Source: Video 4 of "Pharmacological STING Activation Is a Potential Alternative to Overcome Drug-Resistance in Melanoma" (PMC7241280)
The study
The authors treat cultured human melanoma cell lines with diABZI, a small-molecule agonist of the innate immune protein STING, alone or together with the BRAF inhibitors dabrafenib or vemurafenib, and examine STING signalling, the antioxidant regulator NRF2 and cell behaviour.

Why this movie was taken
It is one of six live-imaging movies (untreated, each BRAF inhibitor alone, diABZI alone, and diABZI with each inhibitor). This one is identified from its file number and the supplementary list as diABZI alone. C32 cells, which carry a BRAF V600E mutation and are moderately resistant to BRAF inhibitors, were seeded in a chamber slide and treated a day later; the paper gives the diABZI dose as 21 nM. Single panel, greyscale transmitted-light view, no fluorescent marker described. Taken at 10X; the methods state one image every 20 min over 24 h, but no clock or scale bar is visible in the frames supplied, and the file's frame count does not exactly match that schedule.

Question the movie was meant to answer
How do the number, shape and behaviour of C32 cells change, if at all, over about a day with diABZI?

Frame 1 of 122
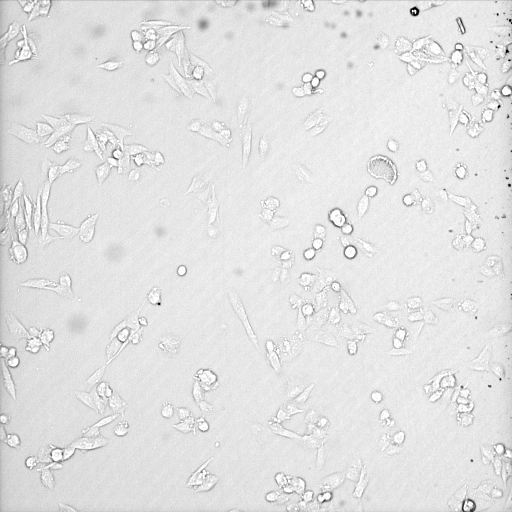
These C32 melanoma cells are a day past seeding and growing as a sparse, attached population, the baseline against which any effect of diABZI must be judged. Their BRAF V600E kinase signals constantly through MEK and ERK, which drives division without growth-factor input. STING sits in the ER membrane as a dimer and normally waits for cGAMP, made by cGAS when DNA appears in the cytosol. diABZI bypasses that step by binding STING directly; in other cells STING then moves to the Golgi and recruits TBK1, which activates IRF3 and interferon genes, with NF-κB alongside. Strong activation can also kill cells, but many melanomas have weakened this pathway, so the outcome here is open.

With no marker, the movie can report only shape, number and movement. Most cells are gripping the substrate, flattened into thin spindles or polygons and gathered in loose islands with much free space, so crowding should not yet limit division or migration. Scattered among them are rounded, refractile cells, some paired; these could be in mitosis, poorly attached or dying, and one frame cannot separate these. A few cells look granular with knobbly edges, possibly stressed or blebbing. Since they are present at the start, they cannot be credited to diABZI.

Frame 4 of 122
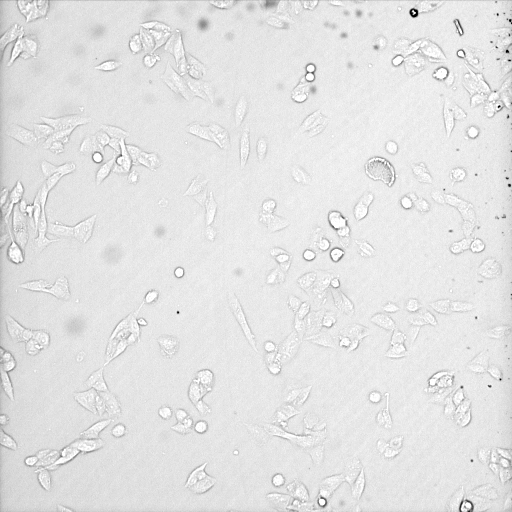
Many of the rounded, knobbly cells are now spreading back onto the substrate, so much of the roughness at the start was reversible contraction or blebbing rather than death. In the upper-left island, the clump of bright round cells has flattened into smooth-edged polygons, and the round cell touching a spindle below the large crescent-shaped object now lies flat against it. The relaxation is still under way: cells change about as much in the second 20-minute step as in the first. A small focus change could soften the edges but not redraw the outlines.

Probably the cells are recovering from medium change and handling: integrin adhesions re-form, Rac-driven actin pushes out the margin and Rho/ROCK contractility falls. At about 40 minutes, diABZI may already have engaged STING, but interferon-driven effects usually take hours. Without the untreated movie, a drug contribution cannot be excluded. Some cells stay round, including a tight pair; division remains unproven.

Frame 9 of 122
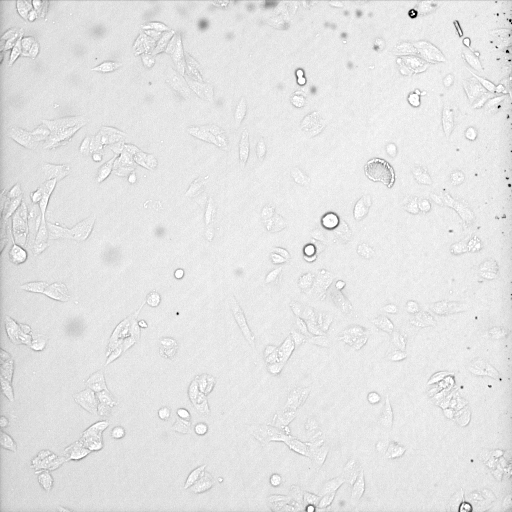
The population is separating into cells that strengthen their grip and a few that lose it. Spreading continues: in the upper-right island the bright round cell at the edge has flattened into its neighbours, and several round cells in the central islands have sunk into low polygons. Adhesion is still maturing, which argues against a general toxic collapse.

A minority moves the other way. Below the crescent, the large irregular cell has rounded into a smooth sphere and parted from its flat neighbour, while a second sphere has shifted onto a nearby round cell. Their dark rims probably mean they stand above the focal plane, barely attached. The tight pair has turned and moved away from the cell beneath it as a unit. Below the upper-right island, a knobbly cell has left its neighbour, still carrying bulging blebs: contractile cortex pushing membrane outward, as in apoptosis or failed attachment. Both were abnormal before this interval, so neither points clearly to diABZI, and no division is resolved.

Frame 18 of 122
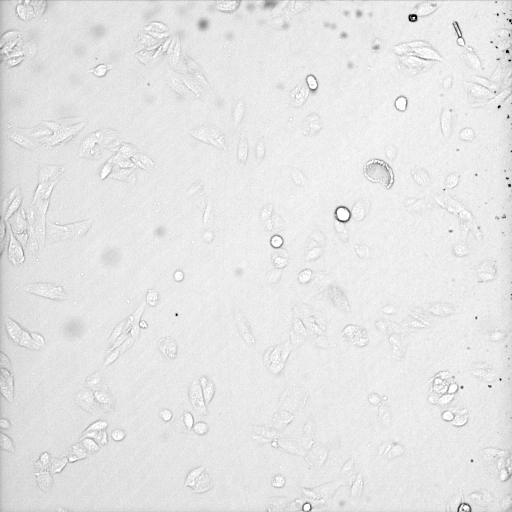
Contractility and adhesion are still being rebalanced cell by cell, and most cells keep spreading: the swollen round cell at the left edge has flattened into a teardrop, and the cell below the tight pair has elongated. The pair itself draws together into a single dark-rimmed oval, which could be furrow regression in late daughters or simply one cell sliding over the other. The blebbing cell below the upper-right island drew its large bulges back, then made smaller ones while moving away. My apoptosis reading therefore weakens, since a live cortex re-forming under actomyosin retracts blebs, whereas dying cells usually fragment.

The large sphere below the crescent lengthened, briefly looked two-lobed, then rounded again. That could be cortical oscillation or failed cleavage; no daughters separated.

Two newer changes go toward rounding. An isolated spindle near the upper-left island has balled up with thin fibres still attached at both ends, as expected before mitosis, though simple retraction remains possible. In the lower-right island, cells contracted into bright beads and a gap opened. At about 3.3 hours, such scattered responses do not yet indicate a diABZI effect.

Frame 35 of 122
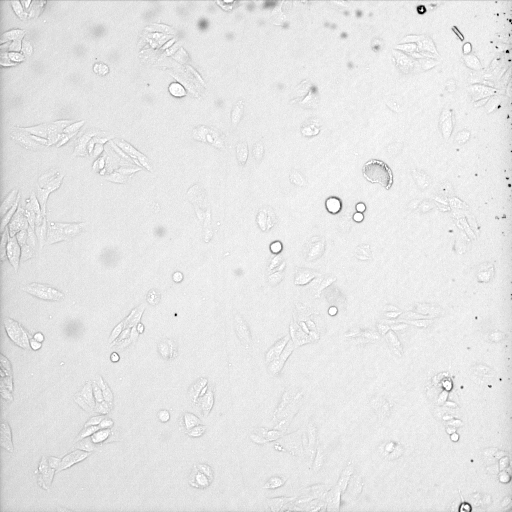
C32 cells are now dividing: at least five round up and split. The balled-up spindle near the upper-left island pinches into two daughters that are already flattening, so its rounding was mitotic. The same sequence follows in the island below it, at the left edge, beside the large sphere and in the lower-right island, where some of the earlier beading was mitotic rounding too. RhoA and osmotic pressure typically stiffen the cell into a sphere for the spindle, a contractile ring splits it, and adhesions re-form. At about 6.7 hours, diABZI has not blocked mitosis or cytokinesis in these cells; whether it slows entry requires the untreated movie.

The large sphere becomes lobed again yet stays single, possibly a stalled or failed division. The blebbing cell's bright body disappears, leaving a faint flat cell there, probably the same cell respread. The oval formed by the tight pair also sinks and flattens early in the interval, so both were viable despite hours of poor grip. One lower-right cell shrinks, crumples and darkens, probably dying, but a single such cell does not show a drug effect.

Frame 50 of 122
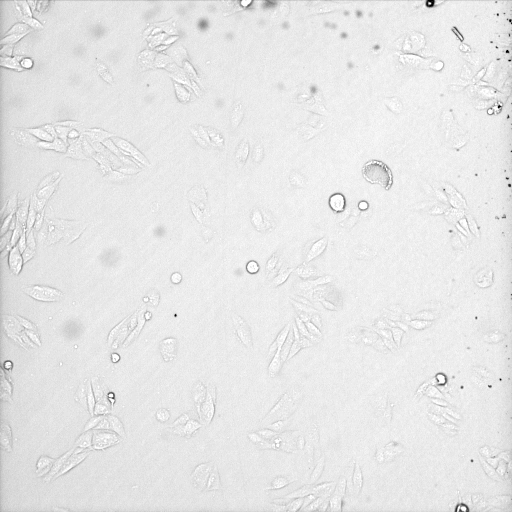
Division continues and many daughters re-attach, though deaths begin to subtract from any gain. The left-edge daughters and the lower-right beads have spread into flat cells, presumably as mitotic rigidity falls and integrin adhesions re-form. At the lower tip of the upper-left island, a rounded cell is cleaved into two touching bodies, but they then come together under one round outline before flattening late in the interval. One sister may have slid over the other, or the furrow regressed, so this division may have failed.

Re-spreading is uneven. Of the paired spheres beside the large one, one flattens while its partner stays round, probably because their adhesion differs. The large sphere still has not divided, and the sphere above the central island has slid off its neighbour, suggesting poor attachment.

Three cells look newly damaged: one in the lower-left island blebs and collapses into a small dark body, one at the left edge contracts into a dark-rimmed ball, and one in the upper-right island becomes a vesiculated cluster, all probably dying. At about 9.7 hours, a late STING effect is possible, but sporadic death is equally plausible without the untreated movie.

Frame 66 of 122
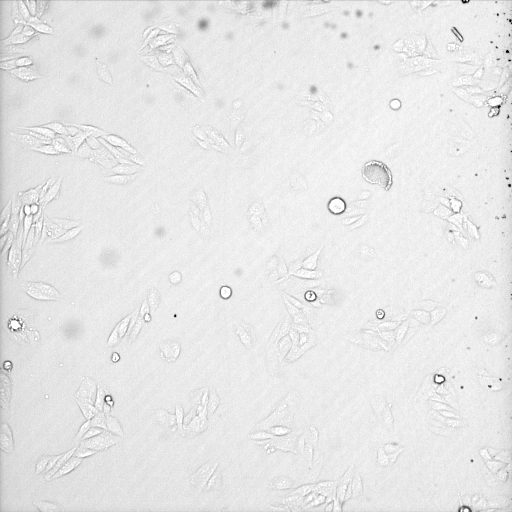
Several C32 cells now die within an hour or two of one another while others keep dividing. In the right-central island a flat cell erupts into blebs, then shrinks to a dark-rimmed ball; a central-island cell repeats this slightly later, and a left-edge cell is blebbing vigorously by the end. Unlike the earlier reversible blebbing, the first two condense without re-spreading, which fits apoptosis: caspases activate ROCK1, and actomyosin tears the cortex from the membrane. Strong STING signalling induces BH3-only genes and apoptosis in T cells, whereas fibroblasts and macrophages resist it (PMC5585373), so a late diABZI effect at about 9.7 to 12.7 hours is plausible, but spontaneous death is not excluded.

In the left island a rounded cell splits into two touching spheres, so division still proceeds. The small sphere beside the large one finally flattens, showing slow re-attachment rather than lasting damage. Below the upper-right island, the flat cell where the early blebbing one had re-spread rounds early in the interval and stays round without dividing, perhaps delayed in mitosis or losing adhesion again.

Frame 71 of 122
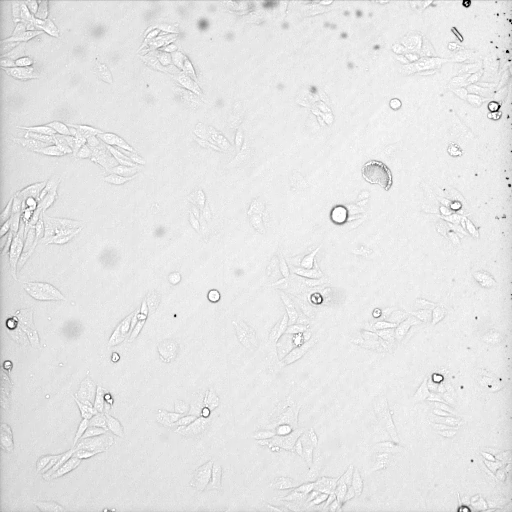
Death by blebbing and condensation is now spreading to cells in several islands rather than staying sporadic. The left-edge cell that was blebbing vigorously shrinks to a dark-rimmed ball almost at once, and the vesiculated cells in two islands toward the right condense similarly, which supports apoptosis. A previously flat cell in the lower central island rounds up and bursts into blebs within a few frames, and a cell in the small island below and to its left collapses into a compact ball. Their neighbours stay flat, so commitment is cell by cell, probably reflecting different thresholds for BAX/BAK opening and caspase activation.

In the left island, one of the two newly divided spheres turns knobbly while its partner stays smooth. This may be death after division, but daughters can also bleb reversibly as they re-spread.

The clustering makes a delayed diABZI effect more plausible, though the untreated death rate is needed. Most cells remain attached, and one in the lower central group is rounding, possibly for mitosis.

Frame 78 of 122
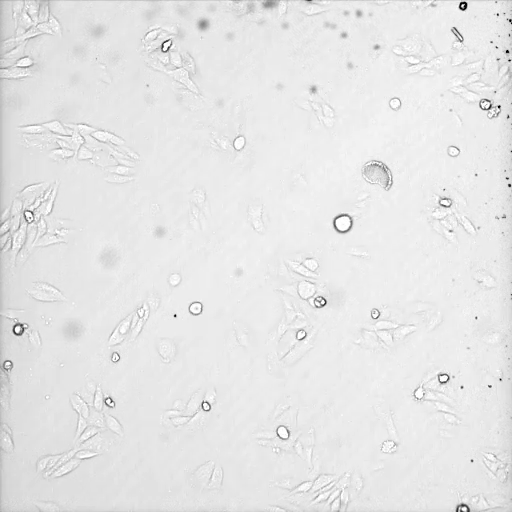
Apoptosis-like death continues to spread through the population, and condensed cells are accumulating because none has re-spread. The blebbing cell in the lower central island shrinks to a smooth, dark-rimmed ball, and an isolated blebbing cell below the upper-right island also rounds and compacts. A cell in the upper-left island collapses within a few frames, while new blebbing starts in the lower-right island and later in a spindle to its left. Caspase-driven contraction probably explains the sequence, though no marker confirms it.

In the left island, the knobbly daughter condenses, supporting death after division. Its partner is no longer spherical, and an elongated cell nearby is probably that daughter re-spreading, so sisters can differ in fate.

Two other cells, one central and one below the upper-left island, round smoothly late, perhaps for mitosis. The lower central rounded cell has not divided. A delayed diABZI contribution gains plausibility, but most cells remain attached and the untreated rate is still needed.

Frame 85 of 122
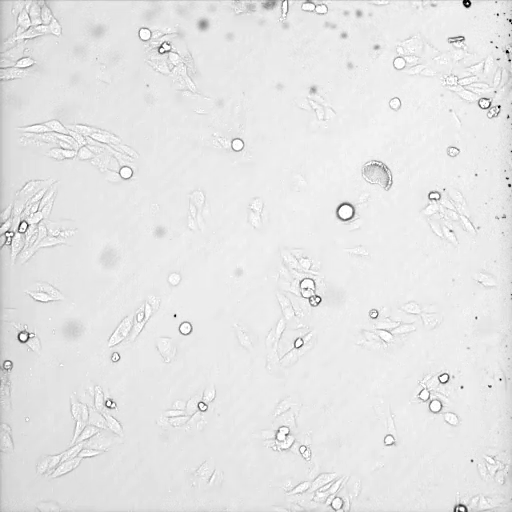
Mitotic entry now rises alongside continuing cell death, so any late diABZI effect has not shut down the cell cycle. The lower central rounded cell splits into two touching spheres almost at once, confirming that its rounding was mitotic, and a cell at the upper edge rounds and then divides late. Smooth spheres also form in the upper-left and upper-right islands, the left island with the long arc of cells, and the lower-right island; these are probably entering mitosis, but have not yet divided. The rounded cell below the upper-left island also remains single.

Death takes a different course: the blebbing spindle near the lower right compacts within an hour, and its lower-right neighbour becomes smoother and smaller. New blebbing appears in the left and upper-right islands, and a flat cell just below the newly divided lower central pair contracts into a small knobbly body. That pair also becomes lobed as a cell beneath it rounds, so its daughters may not be healthy.

The large pale central cell holds a smooth sphere for more than an hour, then abruptly becomes lobed; cleavage and blebbing both fit. Neighbours still differ in fate, probably through cell-cycle stage and apoptotic threshold.

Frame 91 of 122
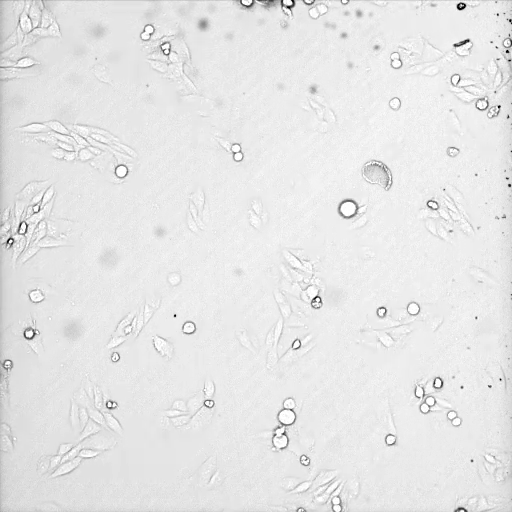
Most of the smooth spheres from the last interval now complete cytokinesis, confirming that they were mitotic and that late cell death has not stopped division. The upper-left sphere splits first, followed by the single cell below that island and one in the bottom-edge island. Two lower-right cells and one in the upper-right island split later. Separation about one to two hours after rounding suggests that these cells satisfied the spindle checkpoint without a long arrest. The clustering could reflect partial synchrony after seeding or medium change, which is only a guess.

The lobed central cell resolves into three bodies of unequal size, which then begin to flatten. That favours division over lethal blebbing, perhaps multipolar, though a neighbour could supply the third body. Two flat cells, one at left and one in the right-central island, round smoothly, while the sphere on the long arc stays single. In the lower central group two large spheres rise beside the earlier daughters, which stay lobed and dark-rimmed rather than re-spreading.

Meanwhile, the blebbing upper-right cell condenses and a lower-right cell narrows and darkens. Death therefore continues beside proliferation, and its link to diABZI remains unproven.

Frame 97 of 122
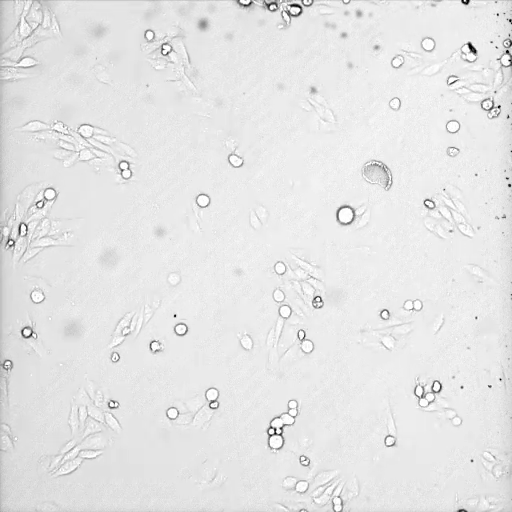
C32 cells are entering mitosis in a stronger wave, so the late deaths have still not halted proliferation. At least ten flat cells in the central, left, small lower and upper-right islands round smoothly, many within 20 to 40 minutes, as expected when mitotic kinases loosen adhesions and stiffen the cortex. Two touching central cells round together, perhaps sisters keeping similar cycle timing. Detachment before death could look the same until they divide.

Two earlier candidates now prove mitotic. The right-central sphere splits soon after rounding, whereas the one on the long arc stayed round for about two hours before elongating and dividing, probably delayed at the spindle checkpoint. In the stacked round cells near the bottom, a large sphere turns lobed and its small neighbour becomes two bodies, but overlap hides the lineage; the older daughters in that stack are now two small dark-rimmed balls, probably dying. Elsewhere a daughter flattens while its sister stays round.

A ruffled cell between the lower islands shrinks into a knobbly ball, probably dying. Earlier condensed cells do not recover, and whether diABZI drives these deaths remains unresolved.

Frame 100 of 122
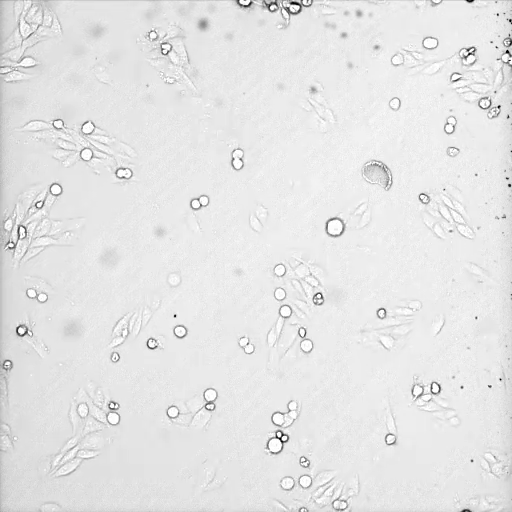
C32 cells now carry the mitotic wave through cytokinesis, so most of the rounding seen earlier was division rather than detachment. Three isolated spheres, at centre-left, at the left edge and below the upper-right island, split almost at once. Left of the central island, a cell rounds and cleaves within about an hour, too quick for a long spindle-checkpoint arrest. The right-central daughters begin flattening, as expected when mitotic kinase activity falls and adhesions re-form. The pair at the end of the long arc turns and draws back together under one outline, so its earlier division may not hold.

New spheres form in the left and lower-left islands, while an upper-right sphere turns oval, probably entering anaphase. Four beside the central island remain undivided, too briefly to call arrested.

Death continues: the ruffled left-island cell condenses, as does the knobbly ball between the lower islands. In the upper-left island a flat cell starts blebbing and a small sphere roughens, either dying or re-spreading. diABZI's role is still unproven without the untreated movie.

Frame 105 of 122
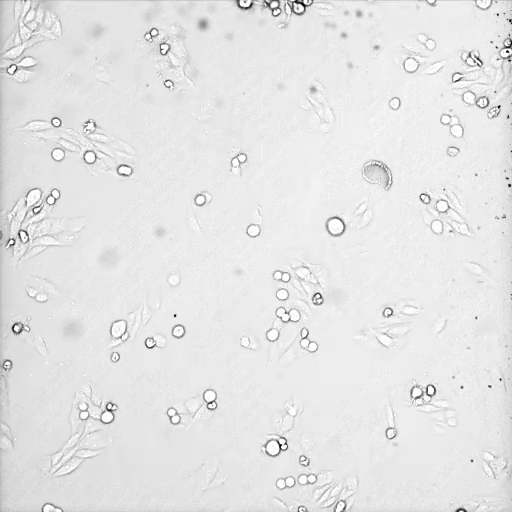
Cytokinesis now runs through the central island: three of its four waiting spheres cleave within 20 to 40 minutes of one another while the fourth stays whole, so most of these cells were in ordinary mitosis, not arrested. The oval upper-right cell also splits, supporting my anaphase reading, as do spheres in the left-side and lower-left islands and both at the bottom edge. New spheres form beside the central island and in the right-central and left islands, so entry continues, while older daughters flatten as adhesions re-form.

Some mitoses may be faulty. The pair below the left island's right end becomes one dark-rimmed oval no larger than the sphere it came from, so its division may have failed by furrow regression, unless the sisters overlap. Near the upper centre, the daughters of an earlier division, which had drawn together, now lie beside a third body; a flat neighbour rounding onto the pair is as likely as a multipolar division.

Death persists: a smooth left-island sphere erupts into blebs without visibly dividing, perhaps dying in mitosis, and the upper-left blebbing cell condenses. Without the untreated movie, neither can be assigned to diABZI.

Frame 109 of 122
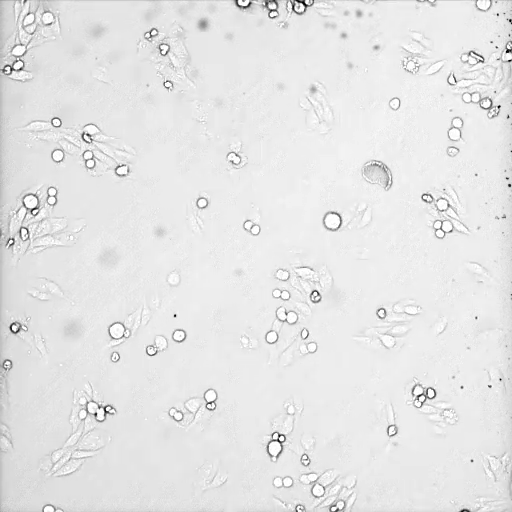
Cells in the mitotic wave continue through cytokinesis and into re-adhesion, while new cells enter behind them. Midway through the interval, the last waiting sphere of the central island's upper group cleaves, as do one in the left island and one in the upper-right island; the sphere above the central island elongates, then separates. The right-central sphere ends beside three round bodies, but a neighbouring flat cell seems to round there, so I favour a two-way division over a multipolar one. Flat cells round in the upper-left and bottom islands, while earlier daughters in the upper-right and left-side islands re-spread, so many of these divisions yield adherent cells.

Death now touches cells that had rounded. A smooth upper-right sphere bursts into blebs without visibly dividing, which fits death in mitosis, and a lower-right cell blebs just as suddenly. In the left island the blebbing cell condenses, and the merged oval remains single, modestly supporting failed cytokinesis. Any diABZI contribution to these deaths still needs the untreated comparison.

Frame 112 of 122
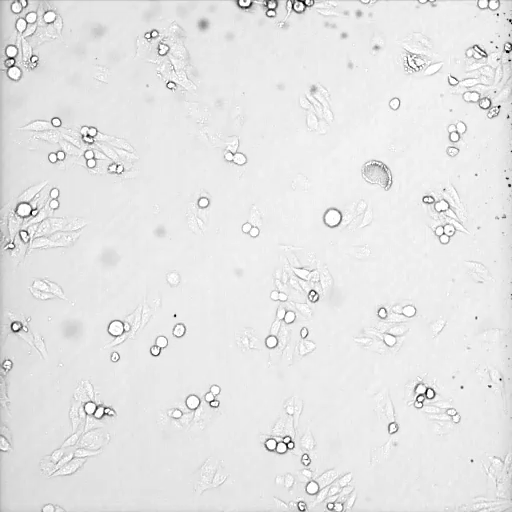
C32 cells keep completing mitosis, so cytokinesis is still working late in the movie. In the left island one sphere elongates and then separates, and a rounding cell cleaves into two within about 40 minutes; spheres in the small lower island and at the upper edge split even sooner. Flat cells in the upper-left, small lower and right-hand islands round up behind them, while daughters in the central and bottom islands lose their spherical shape, probably as mitotic kinase activity falls and integrin adhesions re-form.

The large sphere in the bottom stack becomes irregularly lobed, then resolves into two smooth bodies, favouring a turbulent division over death. The lower-right blebbing cell also contracts into two small spheres; apoptotic fragments and daughters both fit, so its death is less certain than I implied.

Two rounded cells end differently. The merged oval below the left island's right end roughens and breaks into two ragged, dark bodies, so its division probably ended in death of both sisters or of one refused cell. The upper-right blebbing sphere collapses into a ragged, granular mass, strengthening death in mitosis, and a round upper-left cell shifts, roughens and breaks up. Proliferation and death still coexist, with diABZI's share unresolved.

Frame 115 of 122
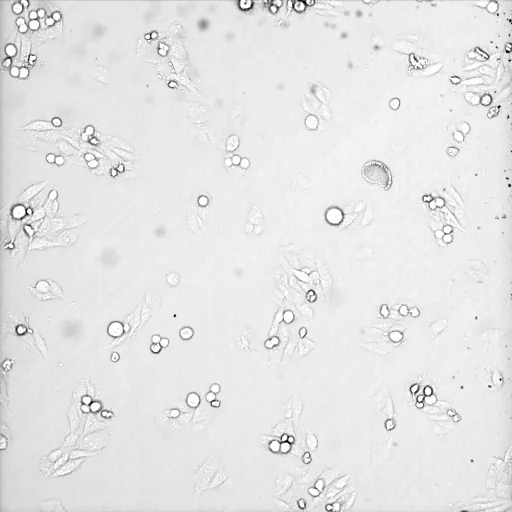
C32 cells pass through another burst of cytokinesis, which shows that furrowing still works in many cells late in the movie. In the corner island at upper left, one sphere splits early, and others elongate and cleave later, replacing a few large spheres with a cluster of smaller ones. Single spheres above the central island, in the lower-left island and beside the dark-rimmed cell at centre-left also divide early. Right-central, central and bottom-island spheres follow later. Many smaller, touching daughters probably still have stiff cortices, while the pairs at centre and on the central island's left side have flattened, consistent with adhesions re-forming.

Behind them, cells round in the small upper-central, left-side and right-central islands, probably entering mitosis. A few large spheres remain single; delayed mitosis or poor attachment would both fit.

The ragged upper-right cell contracts further and does not re-spread, supporting its death. Few new deaths are evident, so killing is not visibly accelerating in this short interval, though diABZI's contribution remains unresolved.

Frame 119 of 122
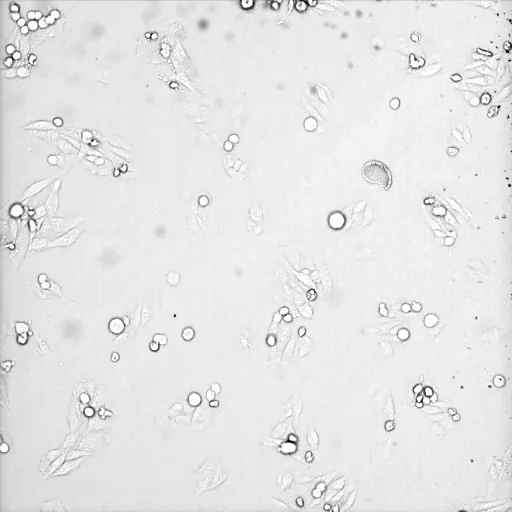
C32 cells are now mostly leaving mitosis, with daughters re-attaching behind a smaller number of late divisions. An oval cell above the centre cleaves early and the trio beneath it flattens; right-hand pairs below the upper-right island spread just as fast. Later, an oval cell in a small left-side island furrows gradually and separates, and spheres in the central and corner islands also split, so cytokinesis still works. Flat cells near the right edge and in the right-central area round smoothly, probably entering mitosis.

Two other changes look more like damage. The flat neighbour of a dark-rimmed left-edge cell abruptly contracts into a knobbly body, and a flat upper-right cell beside the ragged one collapses small. Apoptosis is probable, but mitotic rounding is not excluded.

The two bottom-stack bodies come together as one irregular mass, weakening my claim of successful division: overlap or furrow regression would fit. diABZI's contribution remains unresolved.

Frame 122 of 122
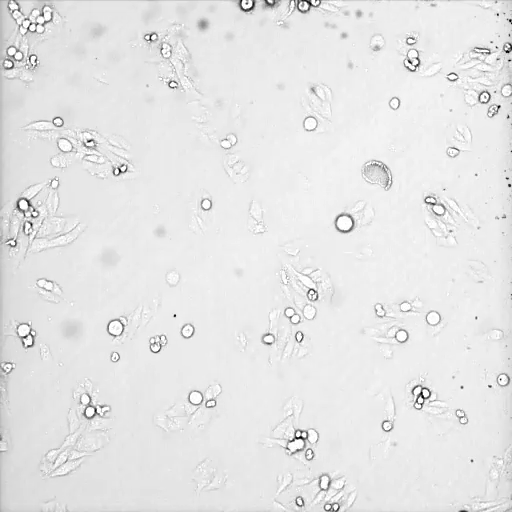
C32 cells end the movie still cycling: daughters re-attach while new cells round up. The pair in the small left-side island, the upper-central pair and two pale cells in the lower-right cluster flatten as adhesions re-form; in the right-central island one daughter spreads while its sister stays round. Flat cells in the central island, left island and beside the bottom stack become smooth spheres or ovals, probably entering mitosis, though none is seen to divide.

Damage appears in several places at once. In the last 20 minutes a flat central-island cell, the re-spread daughters above and to the left of that island, and the tip of a left-edge cell suddenly turn beaded and granular, while two pale daughters beside the dark ball at lower centre-left break into small beads. Blebbing death fits best, but no later image shows whether they recover. The dark-rimmed left-edge sphere turns irregular, then compacts beside small bodies. A touching pair in the bottom island becomes one dark-rimmed oval, from furrow regression or overlap. The bottom-stack mass stays lobed.

Over roughly a day, diABZI alone neither detached most cells nor stopped division. Late deaths are compatible with STING-driven apoptosis, but whether the drug raised death or slowed growth needs the untreated movie.

